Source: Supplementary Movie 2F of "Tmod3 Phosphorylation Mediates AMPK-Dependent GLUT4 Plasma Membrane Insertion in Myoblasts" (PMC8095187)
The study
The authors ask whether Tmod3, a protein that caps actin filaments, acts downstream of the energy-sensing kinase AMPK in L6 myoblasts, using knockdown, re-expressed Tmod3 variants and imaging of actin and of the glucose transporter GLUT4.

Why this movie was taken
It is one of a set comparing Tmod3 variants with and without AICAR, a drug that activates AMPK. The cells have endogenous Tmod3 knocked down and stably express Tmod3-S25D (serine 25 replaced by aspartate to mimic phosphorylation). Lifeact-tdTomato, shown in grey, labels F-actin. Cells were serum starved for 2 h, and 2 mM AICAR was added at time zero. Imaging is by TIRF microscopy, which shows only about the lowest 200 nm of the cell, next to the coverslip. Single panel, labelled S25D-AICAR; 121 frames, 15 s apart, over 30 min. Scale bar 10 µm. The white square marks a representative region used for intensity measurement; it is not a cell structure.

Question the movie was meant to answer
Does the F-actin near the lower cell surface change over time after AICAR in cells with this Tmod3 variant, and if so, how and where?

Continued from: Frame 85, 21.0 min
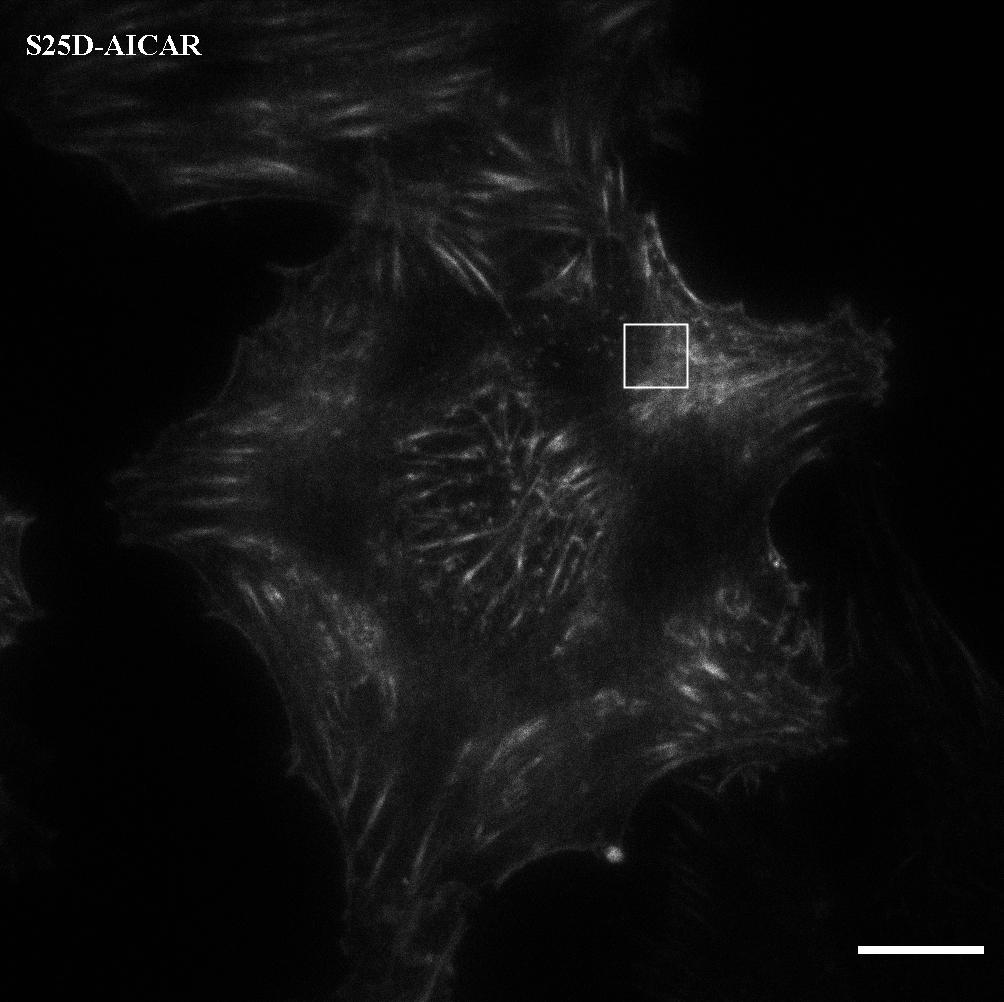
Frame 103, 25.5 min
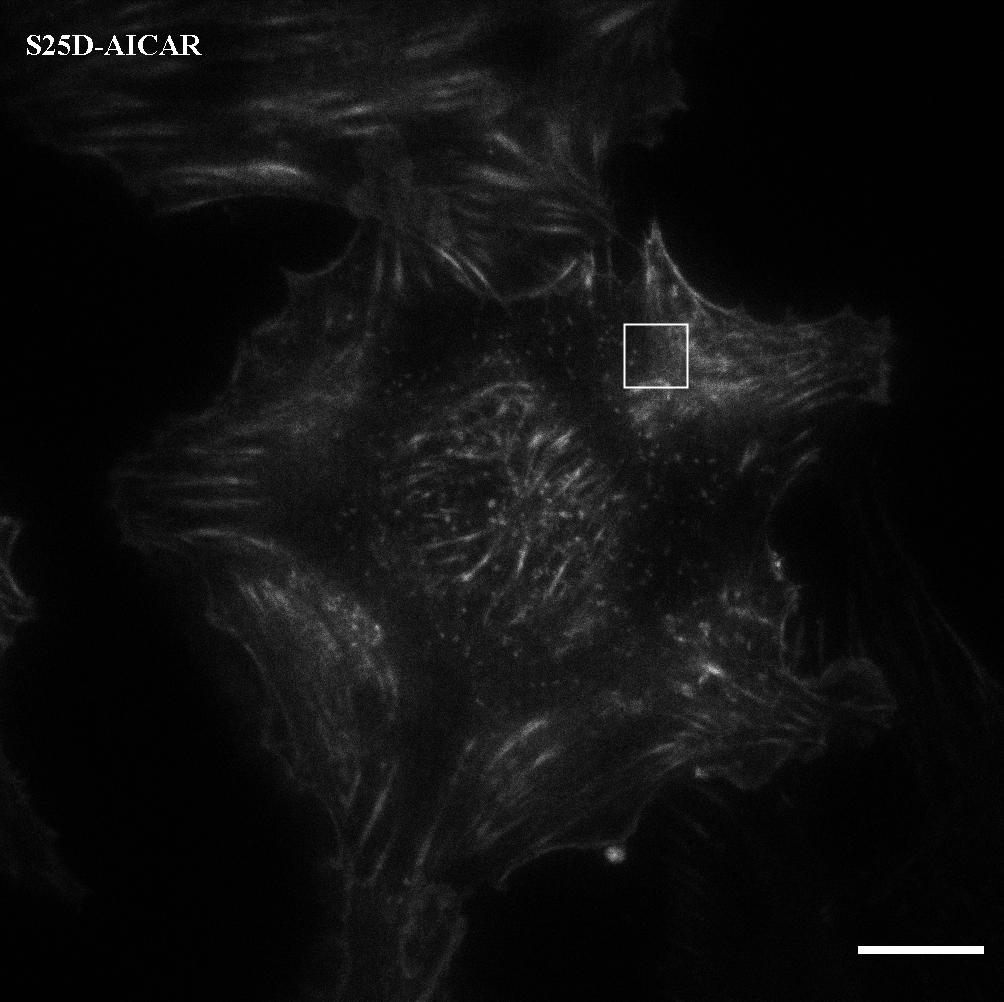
The cell now builds many small, discrete actin spots across basal areas that looked almost empty. A few were already present above the rosette at 21.0 min; from about 24 min they multiply several-fold over roughly a minute and a half until they dot the dim zones around it. Most have moved or vanished within 30 s, which fits short-lived branched-actin patches at pits or moving vesicles better than adhesion-like cores, though Lifeact alone cannot identify them. Because they appear over a wide area almost together, membrane settling back into TIRF reach or a small gain in focus could have revealed some of them.

Meanwhile the lower-right lobe has pushed out thin, rounded lamellae from its side and lower edge, so protrusion has resumed there. The long oblique bundle in the rosette is no longer distinct, and curved filaments arch over its top. The upper protrusion has withdrawn again, and a dark gap beside the upper neighbour suggests the two have partly drawn apart.

The right-hand protrusion loses the brightness it had gained by 21.0 min, while the neighbour does not dim, and the meshwork in the measurement square falls by about a tenth. Whether the spots reflect AICAR needs the untreated S25D movie.

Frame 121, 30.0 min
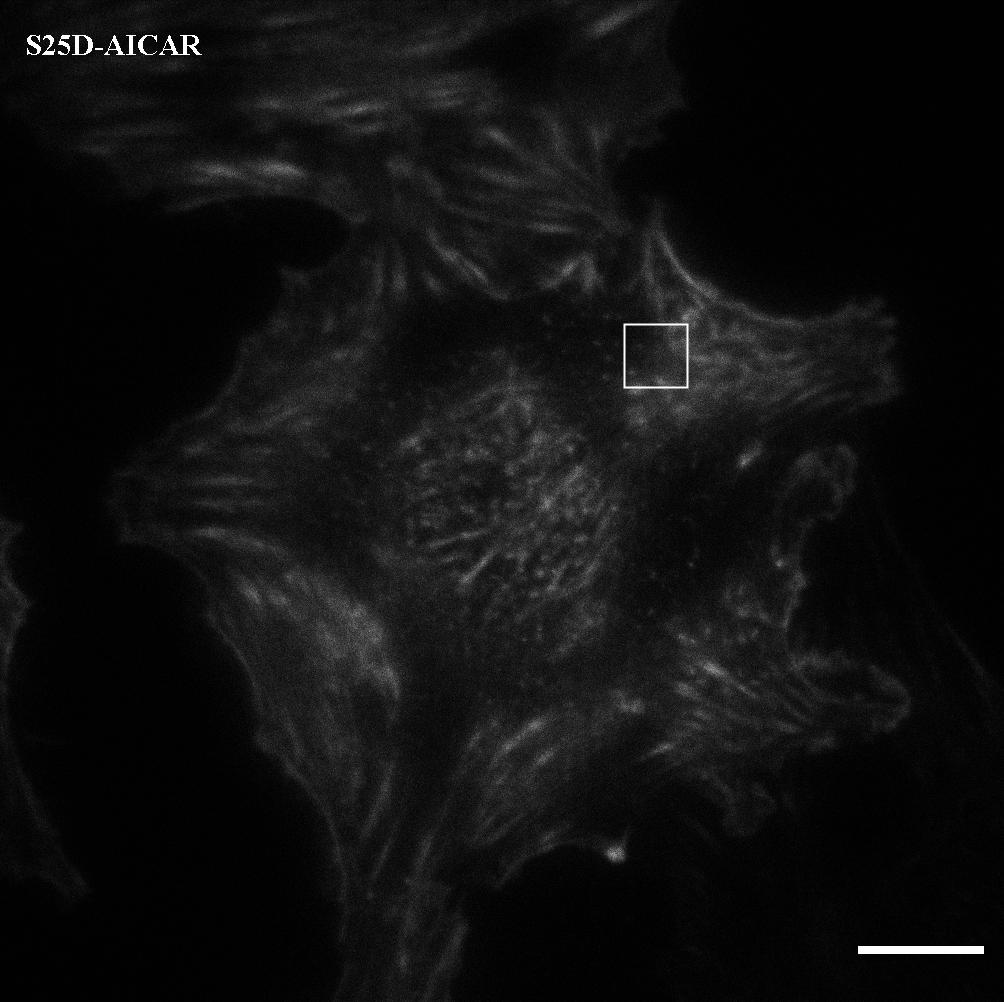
The cell ends the half hour still reshaping its edge and central actin, with no uniform basal response. Along the concave edge below the right-hand protrusion, it has pushed out a curled, rounded lamella, probably by branched polymerisation, and the lower-right lobe extends about 1 µm further. Below that lobe, the thin lamella has narrowed into a folded rim, while the margin at the lower left is now smoother.

The rosette gains many short filaments and dots among its bundles, most clearly at 27.8 min, yet long bundles still cross its lower left at 29.0 min. In the last minute it looks like a dense mat, but focus is clearly softer then, so much of that change may be blur and not loss of bundles. Actin spots around the rosette are fewer than at 25.5 min but still present and shifting at 29.0 min; the final frames are too soft to count them reliably.

The meshwork in the measurement square dims further and ends about 40% below its starting level, while the rest of the cell is down by about a quarter and the neighbour by less than a tenth. Imaging loss alone therefore does not explain it. Across 30 min after AICAR, this S25D cell shows local redistribution without sustained F-actin gain; whether the mimic preset the cortex remains a question for the comparison movies.

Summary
F-actin beneath this myoblast is held in several networks that exchange filaments locally. Tmod3 caps pointed ends and slows subunit loss, while AICAR is used to activate AMPK. At 0 to 0.8 min, the cell keeps its radial rosette and protrusion bundles in place as fine meshwork turns over. By 5.8 min it extends the lower-right lobe sideways by about 4 µm and withdraws the upper protrusion by about 7 µm. Its left margins are taut at 10.8 min, then from about 12.5 to 15 min its lower edges spread again, reaching stationary bright spots that had lain outside the cell and then pinning taut arcs between them. The lobe's lower margin loses its bright actin rim after about 6 min, advances roughly 4 µm from 13 to 15 min, withdraws around 21 min and advances again from about 23 min. By 21.0 min the right-hand protrusion is bundled, brighter and concave below, but that brightness is lost by 25.5 min. Actin spots multiply from about 24 min and are fewer, though still present, at 29.0 min; the last minute is too soft in focus to judge the rosette. Polymerisation and myosin tension probably drive these alternations.

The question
Partly answered. The cell's basal F-actin changes throughout, but locally and in opposing directions: at the lobes, concave edges, right-hand protrusion and rosette (0.8 against 5.8, 10.8, 21.0 and 29.0 min). The measurement square shows no sustained gain. Its meshwork holds until about 6 min, falls to about half by 13 min, recovers partly by 21 min and ends about 40% below the start, a larger loss than in the rest of the cell (about a quarter) or the neighbour (under a tenth). Part of the dip near 11 to 13 min is shared with the neighbour, so imaging contributes. I see no uniform build-up after AICAR. The untreated S25D cell behaves similarly, its square also ending at about half, whereas the control-knockdown cell with AICAR ends about a quarter brighter and the same line without drug stays nearly flat. That fits S25D making the cortex unresponsive to AICAR. The matching wild-type rescue cell with AICAR does not brighten in its square either, however, so these single cells do not show that the lack of gain is specific to S25D. An ineffective drug would look the same: ZMP in muscle may stay below the level that activates AMPK even with AICAR (PMC12341450). In insulin-treated adipocytes, a mimic at a different Tmod3 site, S71D, did give thicker cortical and ventral actin (PMC4354152).

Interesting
1. The lower-right lobe's lower edge cycles through advance, withdrawal and renewed advance, its two advances starting about 10 min apart, while one inner bundle stays nearly in place throughout. That bundle could mark a stable adhesion anchoring a Rac- and myosin-driven edge. The cycle is clear, the mechanism a guess. Image paxillin with Lifeact, and inhibit Arp2/3 or myosin.

2. The central rosette keeps its territory for 30 min while its filaments shift between radial, curved and linked order. It could be an actin array beneath the nucleus or a specialised adhesive zone. I am confident it persists, unsure what it is. Label nuclei, vinculin and myosin II, and measure turnover by FRAP.

3. Actin spots multiply several-fold between about 24 and 25.5 min, and most move or vanish within 30 s. They could be endocytic or vesicle-associated patches, possibly linked to GLUT4 traffic. Confidence that they turn over or move quickly is moderate; what they are, and whether AICAR matters, is unknown, and focus could reveal or hide some. Use two-colour TIRF with clathrin, cortactin or GLUT4, with focus lock and a no-AICAR control.

